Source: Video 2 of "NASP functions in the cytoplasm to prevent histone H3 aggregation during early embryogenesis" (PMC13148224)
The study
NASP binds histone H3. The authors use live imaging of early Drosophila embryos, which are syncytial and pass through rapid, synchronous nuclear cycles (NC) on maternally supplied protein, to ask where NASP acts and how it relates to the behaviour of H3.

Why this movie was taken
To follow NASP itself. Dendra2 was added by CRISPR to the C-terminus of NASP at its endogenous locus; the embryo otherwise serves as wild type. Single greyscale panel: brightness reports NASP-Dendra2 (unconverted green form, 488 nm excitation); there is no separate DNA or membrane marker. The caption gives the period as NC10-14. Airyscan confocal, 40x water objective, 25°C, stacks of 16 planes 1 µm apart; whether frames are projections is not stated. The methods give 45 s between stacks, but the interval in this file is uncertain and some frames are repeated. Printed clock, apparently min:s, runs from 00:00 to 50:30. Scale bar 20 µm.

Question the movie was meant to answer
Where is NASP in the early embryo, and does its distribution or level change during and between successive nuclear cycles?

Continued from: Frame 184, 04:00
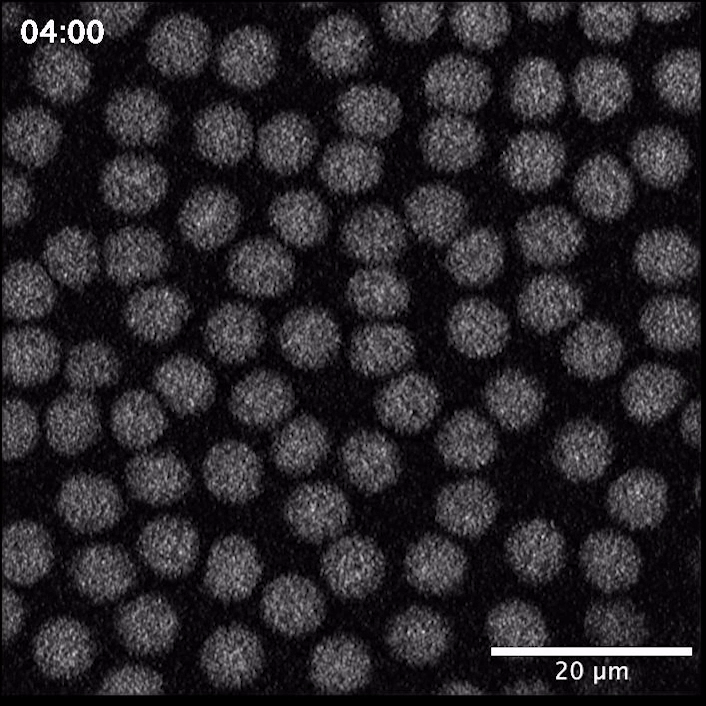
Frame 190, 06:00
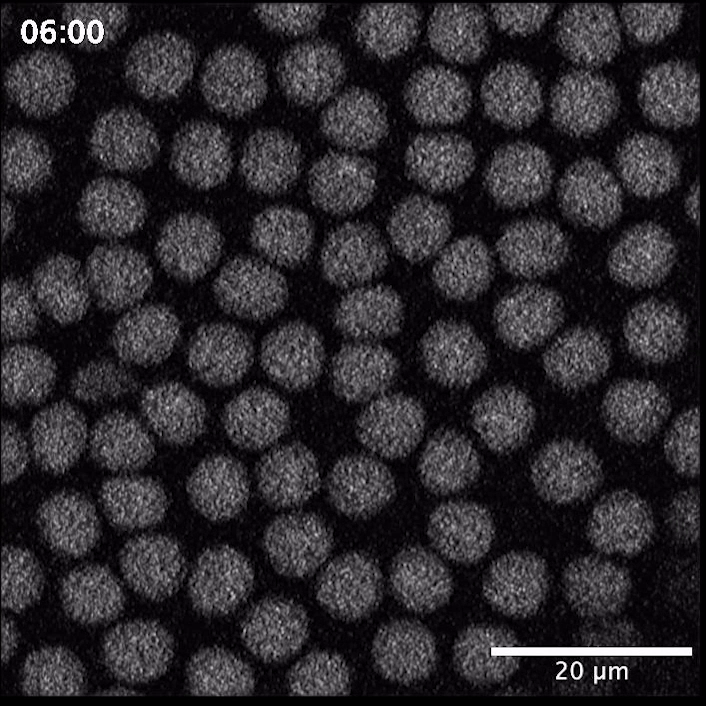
The nuclei, probably NC13, remain in interphase, and NASP import is slowing along with swelling. Over these 2 min (64:00 to 66:00) most widen from about 6.3 to 6.7 µm, again roughly a 1.2-fold volume rise but at about half the earlier pace. NASP brightness stays roughly level, so its content per nucleus is probably still edging up. NASP has now been nuclear for about 6 min, evenly distributed, with no release or division.

One nucleus, already dimmer at 64:00, steadily loses signal and becomes a blurred oval while the nuclei around it stay bright. It is probably being pushed or drawn below the imaged layer. In other work, nuclei damaged in division drop from the cortex into the interior ("nuclear fallout"), but crowding could also displace a healthy one, and selective NASP loss cannot be excluded. Another fading nucleus at the field's edge may simply lie where the cortex curves away.

The sheet drifts another 1-3 µm, consistent with continuing cortical flow or embryo movement.

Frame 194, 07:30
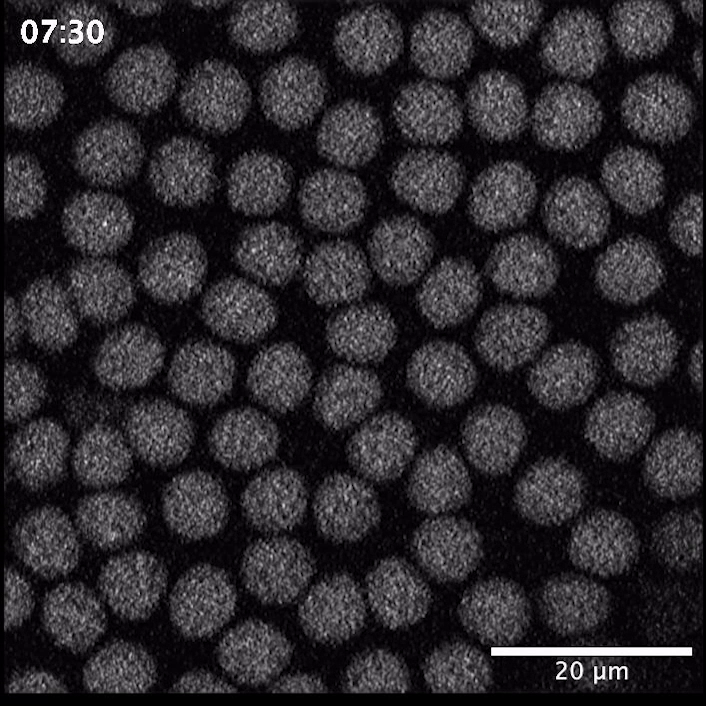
The nuclei, probably in NC13, are still in interphase and swelling very slowly. Over 90 s (66:00 to 67:30) most widen from about 6.7 to 7 µm, close to the limit of measurement. NASP brightness stays level, so content per nucleus rises slightly at most and import is probably nearing balance with the shared pool. NASP has now been nuclear for about 7.5 min, roughly the age at which the previous cycle's nuclei began releasing it. None does so here, as expected if interphase lengthens again while Chk1 holds back Cdk1.

The isolated fading nucleus has all but disappeared, leaving a faint smudge among neighbours that keep their NASP. It faded over more than 3 min, whereas mitotic release took under a minute, so sinking out of the imaged layer remains the likeliest cause. Nuclear fallout is possible, but its DNA and depth are unseen.

The sheet shifts about 2-2.5 µm nearly as a unit, through cortical flow or whole-embryo movement.

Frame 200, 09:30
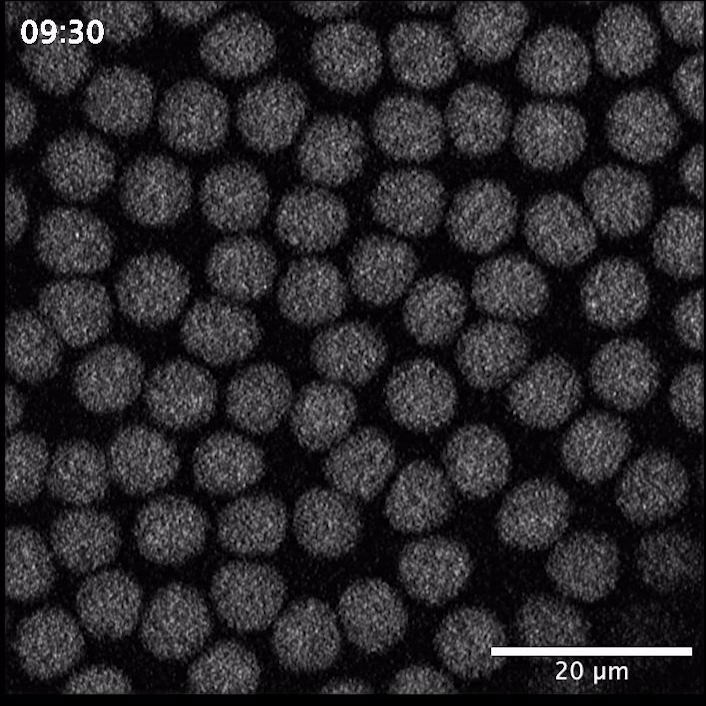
The nuclei, probably in NC13, remain in interphase with NASP inside, and import has probably come close to balance with the shared pool. Over these 2 min (67:30 to 69:30) most widen only from about 7 to 7.2 µm, while NASP becomes slightly less concentrated. Its content per nucleus is therefore almost constant, rising by only a few per cent, though bleaching or a small focus change could hide a slow rise. The cytoplasm stays dark, which argues against release having begun. In other work, H3 itself also stops accumulating in NC13 nuclei, after about 5 min (PMC12678481), so the chaperone and its client may level off in the same interphase.

NASP has now been nuclear for about 9.5 min, outlasting the roughly 8-8.5 min of the previous cycle. This supports the lengthening of interphase suggested earlier, probably because slower replication keeps Chk1 restraining Cdk1 for longer.

The last trace of the isolated fading nucleus is gone, leaving a gap its neighbours have not filled, as expected if it sank. Several nuclei at one edge of the field also dim gradually, probably because the cortex there lies deeper; mitotic release was much faster. The sheet drifts another 2-3.5 µm.

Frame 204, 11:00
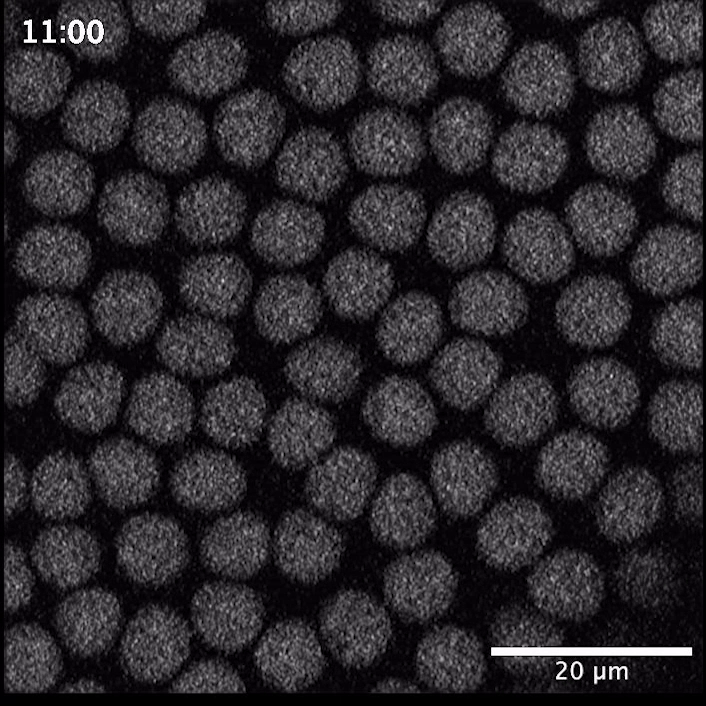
The nuclei, probably still in NC13, remain in interphase and retain NASP, with import and swelling close to a plateau. Over 90 s (69:30 to 71:00), most widen at most from about 7.2-7.3 to 7.4 µm, within measurement error. NASP brightness stays level within the noise, so uptake probably now roughly balances any loss, though bleaching could mask a slow rise. NASP remains evenly nucleoplasmic and the cytoplasm stays dark, so the envelopes are evidently still holding it in.

NASP has now been nuclear for about 11 min, some 3 min longer than in the previous cycle. This fits the slower S phase known for NC13, but DNA replication is not visible here.

The nuclear sheet drifts another 2.5-3.5 µm, mostly as a unit. Nuclei at the previously dim edge fade a little further, without a rise in cytoplasmic signal beside them, which favours their sinking from the imaged layer as the cortex curves or tilts over early mitotic release.

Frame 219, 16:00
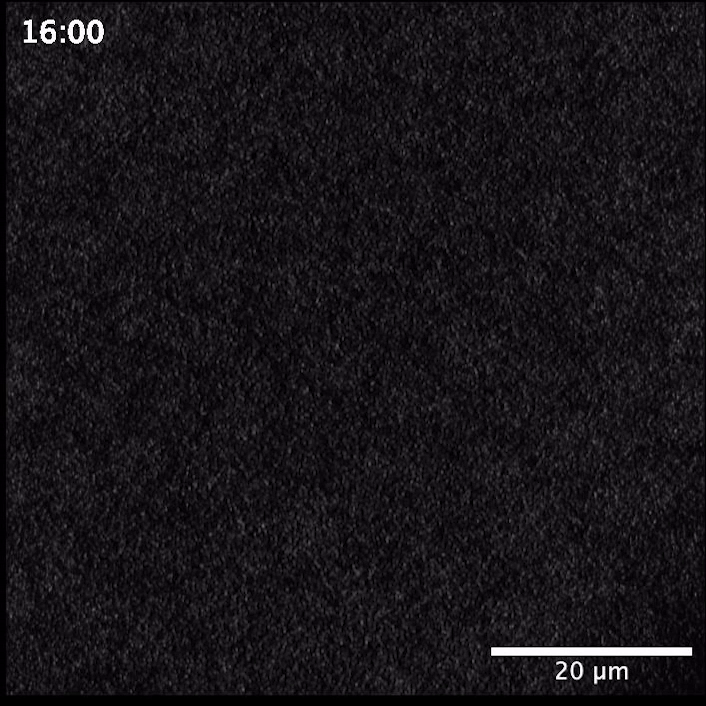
The nuclei have entered mitosis and released NASP for the fifth time, ending what is probably NC13. They hold it through 74:30 (clock 14:30), at a plateau near 7.4 µm, although many become more oval from 73:30, perhaps as centrosomes and microtubules reshape them in prophase. At 75:00 release is under way and uneven: many central nuclei are half emptied while others close by are still full.

By 75:30 most nuclei have nearly emptied. Faint nucleus-sized traces last longest toward the previously dim edge, so those nuclei had not begun early release, supporting the depth explanation. By 76:00 nearly all are empty, the cytoplasmic grain has risen and no chromosome shapes appear, again fitting soluble NASP escaping through permeable envelopes.

NASP stayed nuclear for about 15 min, nearly twice as long as last cycle, and release came about 21 min after the previous one. Both fit NC13's slower S phase. Peak diameter is below NC12's 8.2 µm, and peak content per nucleus is about half of NC12's, just as the number of nuclei has about doubled. That is what a nearly fixed pool shared among more nuclei predicts, and darkness now does not show NASP was degraded.

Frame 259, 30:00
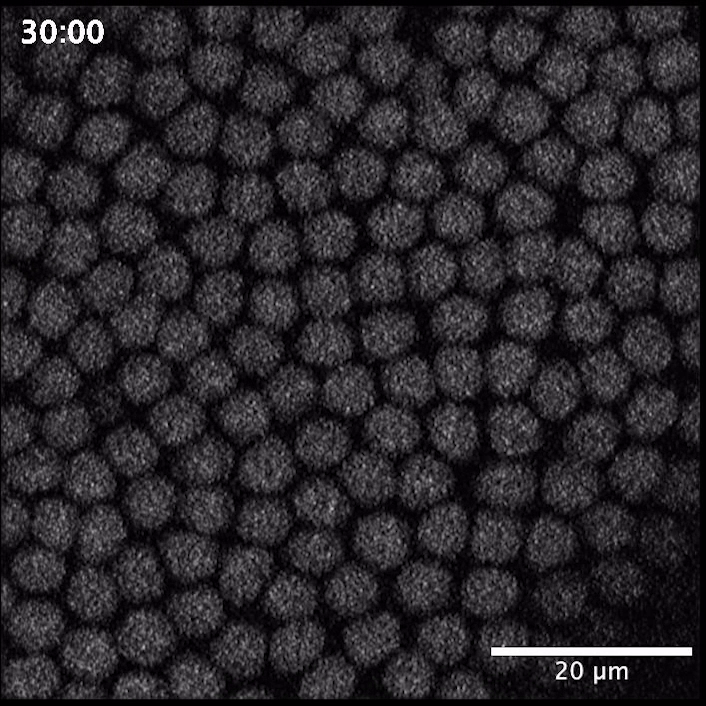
NASP has completed its fifth re-import, and the nuclei have almost doubled again, from nearly 70 to about 125, fitting NC14. NASP stays dispersed through 81:00 (clock 21:00), with no chromosome-shaped signal, then returns across the field from 81:30 in small, blurred nuclei that are about 4.3 µm wide by 83:00. Nuclei stay without NASP for about 5.5 min, against about 4.5 min in the previous mitoses, matching the known longer mitosis after NC13 (PMC3813724). The cytoplasmic grain falls in two steps: a brief peak at release relaxes by about 78:00, probably as NASP spreads away from the nuclear layer, and a second fall accompanies refilling, as drawdown of the pool predicts.

By 85:30 the nuclei reach about 5 µm and brighten clearly, so import outpaces swelling. They then widen only to about 5.3 µm by 90:00 while NASP dims by nearly a fifth, so content per nucleus hardly changes, although bleaching may contribute.

At a similar age NC13 nuclei were near 7 µm, more than twice the volume, as expected if twice as many nuclei split a limited supply of importable proteins. NC14 is known to bring a long interphase, cellularization and major zygotic transcription, none visible here. A few dim nuclei probably lie deeper.

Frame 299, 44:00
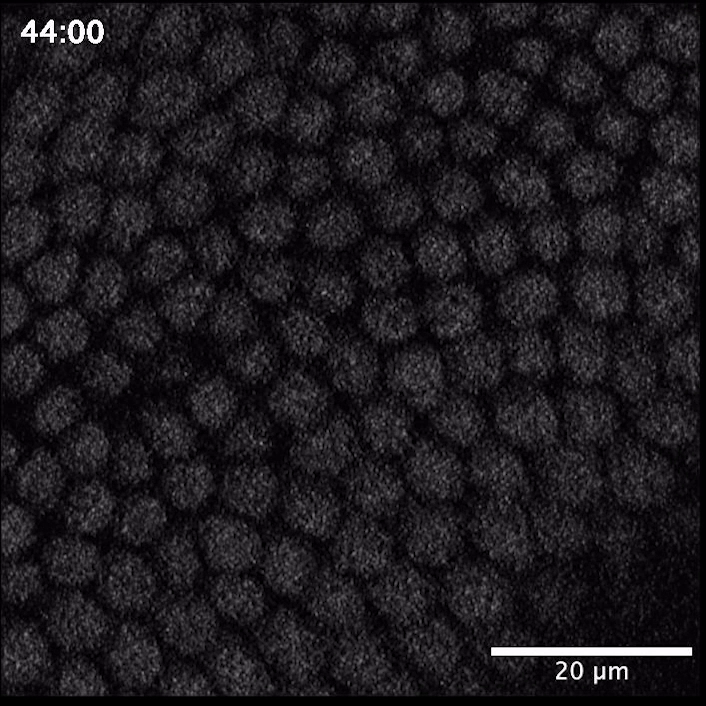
NASP stays inside the nuclei, probably in a prolonged NC14 interphase, while its signal slowly fades. It has now been nuclear for about 22 min, beyond NC13's roughly 15 min. No nucleus divides or empties abruptly, as expected once the embryo lengthens its cycle and, in other work, destroys the Cdc25 phosphatase Twine (PMC7608951).

The fading runs through the whole interval: nuclear brightness drops by more than a third from 90:00 to 104:00. The signal between nuclei falls too, so NASP is not visibly moving out to the cytoplasm, and neither mitotic release nor simple export or reduced import explains the fade well. NASP turnover, bleaching or nuclei sinking deeper would lower both signals. Bleaching alone is less likely, because content per nucleus held steady for several minutes late in NC13 under what appears to be the same imaging. Total NASP cannot be read from this.

Nuclear profiles also become less uniform: some widen to about 6 µm, while others shrink to 4-4.5 µm and blur. Several narrow or fade beside persistent neighbours, so crowded nuclei are probably shifting to different depths. NC14 nuclei are known to elongate inward during cellularization, but neither elongation nor membranes can be seen here.

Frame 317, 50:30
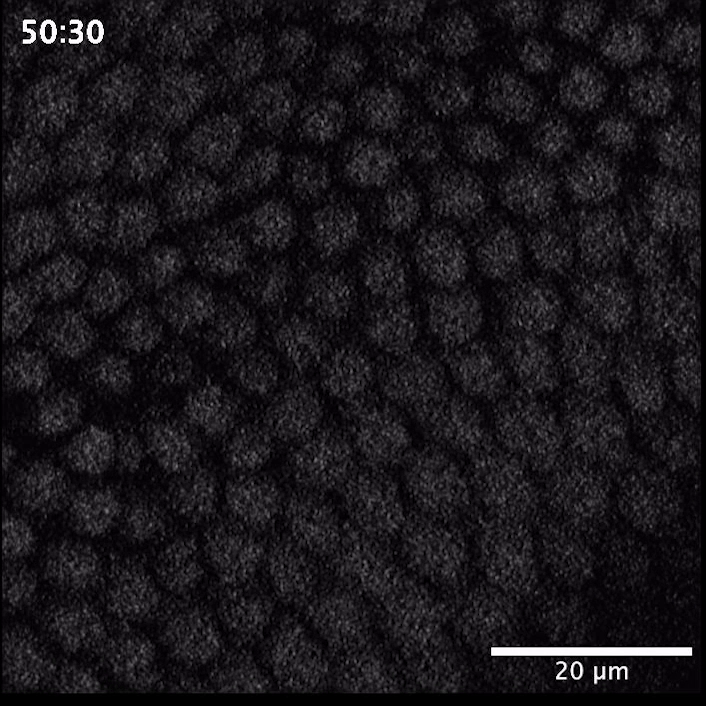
The nuclei, probably in NC14, still hold NASP, and its slow nuclear fade is levelling off: brightness falls by only about a tenth from 104:00 to 110:30, after dropping by more than a third over the previous 14 min. NASP has been nuclear for about 29 min, nearly twice as long as in NC13. None of the nuclei divides or empties abruptly, which strengthens the case for a prolonged interphase. Turnover could have lowered nuclear NASP, but bleaching or increasing depth could produce the fade too; the signal between nuclei does not rise, so export is not evident.

In the central and lower crowd, nuclear outlines soften and several neighbours blur into one another without emptying. Nuclei probably overlap at different depths as they shift or elongate, although defocus could contribute; fusion is not evident. Others stay small and distinct beside them.

Across the movie, NASP entered nuclei six times and left at five mitoses, never visibly concentrating on chromosomes. Its rapid returns support reuse of a persistent pool. Peak nuclear size and NASP content per nucleus fell in the later cycles, consistent with more nuclei sharing it, but total NASP remains unmeasured.

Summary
NASP shuttles between nuclei and the cytoplasm they share, filling nuclei in interphase and leaving at mitosis. Times are elapsed; the clock wraps at 60 min, so the last frame (50:30) is 110:30. The first nuclei appear at 14:30, probably rising from the interior. NASP then enters nuclei six times and leaves at five mitoses (about 18.5, 29, 40.5, 54.5 and 75 min). Release takes about a minute, probably by leakage through permeable envelopes; refilling takes several minutes through import. No chromosome-shaped signal appears in any mitosis, whereas the study's H3.2-Dendra2 movie shows compact chromosome plates at this stage.

Full-field counts roughly double, from about 6 to 11, 20, 35, 70 and 125. Counting back from NC14, the first fill was probably NC9; no independent marker confirms this. NASP stays nuclear for about 6.5 min in NC11, 8-8.5 in NC12, 15 in NC13 and at least 29 in NC14, as expected if S phase lengthens and mitosis is finally delayed. In NC14 its signal fades slowly, without abrupt release, and levels off near the end.

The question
Partly answered. Location is clear: NASP is nuclear and evenly nucleoplasmic in interphase (37:30, 69:30) and dispersed in mitosis, with release caught at 54:30. Darkness at 00:00 reflects nuclei too deep to image and a black first stack, not absent NASP.

Level is less clear. Within a cycle, nuclear content rises with import, then levels off in NC13. Between cycles, late-interphase NASP brightness falls by nearly half from NC10 to NC13; in other work nuclear H3 falls by about 40% over the same cycles (PMC12678481). With shrinking volume, content per nucleus falls by about a third from NC11 to NC12 and by half into NC13. Summed over the field, nuclear NASP is about equal in NC12 and NC13, and the dispersed signal at mid-mitosis is similar in all five. A persistent pool divided among more nuclei explains this best, although the signal floor is unknown. NC14 nuclei hold much less, and NASP turnover, bleaching or depth could contribute. Total embryonic NASP and its relation to H3 cannot be read here.

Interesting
1. At 54:30 nearly empty nuclei lie close to well-filled ones, within a broad wave, and at 55:00 one nucleus still holds NASP after its neighbours have emptied. Each envelope may become permeable at its own threshold of Cdk1 activity. I am confident of the patchiness, less of the cause. Imaging NASP with a Cdk1 sensor and a nucleoporin marker would test it.

2. Peak outer diameter falls from about 8.5 µm in NC11 to 8.2 in NC12, 7.3 in NC13 and 5.3 in early NC14. Assuming spheres, summed nuclear volume rises into NC13 but falls in NC14, suggesting limiting importable proteins or import capacity. Confidence is moderate, because NC14 nuclei may elongate inward. Three-dimensional volumes with altered nuclear density or importin dose would test it.

3. One NC13 nucleus fades over several minutes (64-69 min) and leaves a gap, while its neighbours keep NASP. It had re-formed almost touching another nucleus, so crowding or a faulty division may have displaced it. It probably sinks, perhaps as nuclear fallout after DNA damage; selective NASP loss is possible. Confidence in fallout is low. Deeper stacks with a histone marker, comparing wild-type and Chk2-mutant embryos, would test it.

